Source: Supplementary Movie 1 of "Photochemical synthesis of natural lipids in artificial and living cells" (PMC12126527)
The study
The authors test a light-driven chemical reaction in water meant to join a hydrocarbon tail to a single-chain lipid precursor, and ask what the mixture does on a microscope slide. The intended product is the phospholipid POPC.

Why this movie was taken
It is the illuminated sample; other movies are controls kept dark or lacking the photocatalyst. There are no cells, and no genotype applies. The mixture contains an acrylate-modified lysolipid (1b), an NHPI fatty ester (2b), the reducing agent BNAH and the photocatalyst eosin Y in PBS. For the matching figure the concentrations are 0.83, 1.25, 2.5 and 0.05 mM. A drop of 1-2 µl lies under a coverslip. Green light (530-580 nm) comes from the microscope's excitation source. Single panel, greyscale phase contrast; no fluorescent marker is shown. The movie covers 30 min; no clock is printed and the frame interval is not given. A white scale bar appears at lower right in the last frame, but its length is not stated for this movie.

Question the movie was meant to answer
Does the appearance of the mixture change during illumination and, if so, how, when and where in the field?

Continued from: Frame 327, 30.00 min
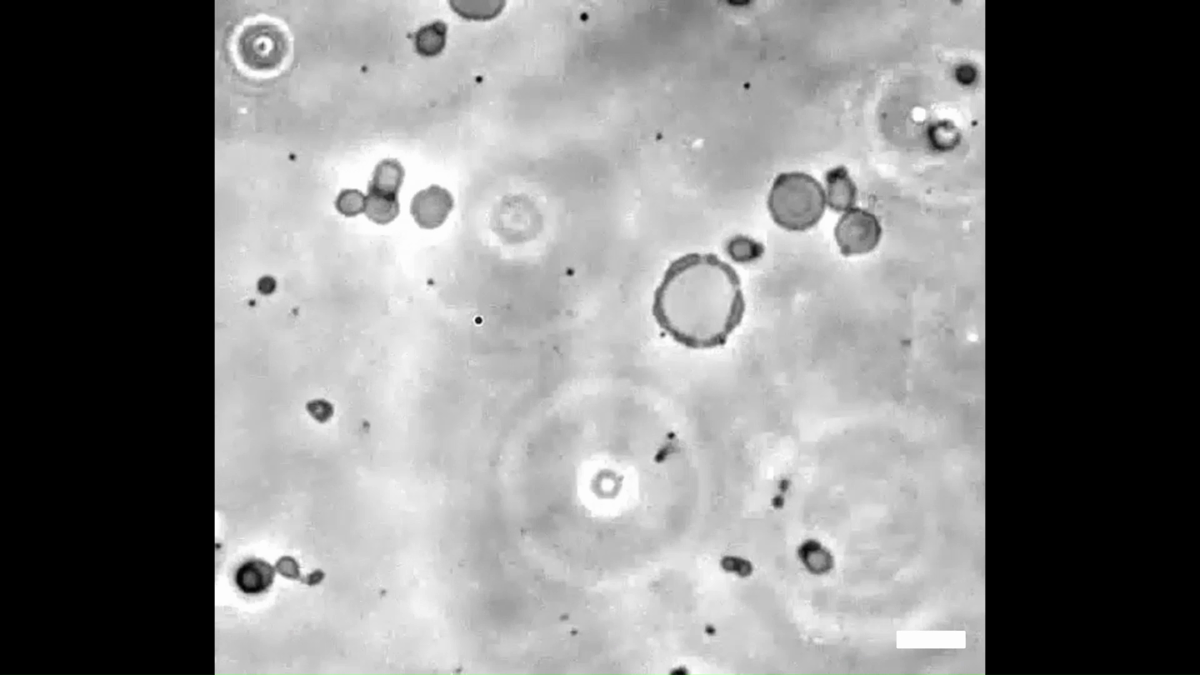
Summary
In this cell-free system, green light is meant to drive eosin Y and BNAH to release an alkyl radical from 2b, which adds to lysolipid 1b to make two-tailed, bilayer-forming POPC. The movie shows only the structures. At 0 min the drop held compact particles; from 0.18 min a short rod pivoted on one glass site. That site sent out a long filament by 3.5-4.0 min, which became a disc, a four-lobed body and, by 4.79 min, a ring around a pale, buffer-like lumen. The ring roughly doubled in diameter between 5 and 15 min and kept widening more slowly to 30 min. A second anchor extended a tube from about 10.2 min, which retracted into a dense sphere with attached beads by 17.85 min. Grey discs swelled from compact particles from about 11-13 min. Several switched reversibly between branched and round forms between 14 and 20.5 min. Later, large bodies mainly flexed, budded and regrouped, while several small particles grew several-fold into dark-capped, pale-centred bodies. Continuing POPC synthesis could feed this, but hydration and aggregation could contribute.

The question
Yes: the mixture's appearance changes clearly during the half-hour. Compact particles and one short rod (0-2 min) give way first to one anchored filament right of centre (3.50-3.96 min), then to a beaded ring (from 4.79 min). By 20.80 min discs, chains and a dense sphere occupy scattered sites, and by 30.00 min several small particles have also swollen. The change is patchy, starting at individual particles; several arrived by drift but then swelled in view. The movie answers how, when and where clearly. It answers whether light-made POPC is the cause only in part. The paper's dark and no-eosin-Y control movies show particles and halos but no such rings, discs or tubes in the fields seen, which supports a need for light and photocatalyst. Each is one field, chemical analysis is still needed, and phase contrast cannot prove bilayers. Flexing alone is weak evidence: preformed vesicles kept without green light (Supplementary Movie 6) also rearrange their buds and chains.

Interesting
1. The beaded ring may be a torus, looped tube or cup rather than one sealed vesicle. A four-lobed disc gained a pale pocket within about 10 seconds (4.51-4.60 min), the early ring was a thick band with two edges, and its lumen matches buffer. I am unsure. Confocal sections with a membrane dye and a dye added to the outside buffer would show whether the lumen is sealed.

2. Branched and round forms interconvert in seconds and in both directions: disc to arms and back (17.21-17.58 min), then arms to disc within about 11 seconds (19.88-20.06 min) and 5 seconds (20.34-20.43 min), at nearly constant projected area in the second case. The switches are well supported; a tipping point in leaflet area difference or volume is a guess. Shuttering the light beforehand, or changing osmolarity, would separate synthesis from water movement.

3. The ring's widening decelerates rather than stops: its diameter rises about 12% from 12 to 16 min but only about 13% over the next 14 min. Meanwhile a particle near the right edge grows more than fourfold in projected area between about 21 and 30 min. The slowing is clear but concerns one body, and the late growth elsewhere argues against a drop-wide halt. Local reactant depletion, eosin Y bleaching, an osmotic limit or simply a fixed supply spread over a larger circumference could explain it. Adding fresh reactants or photocatalyst separately, with POPC measured over time, would test these.

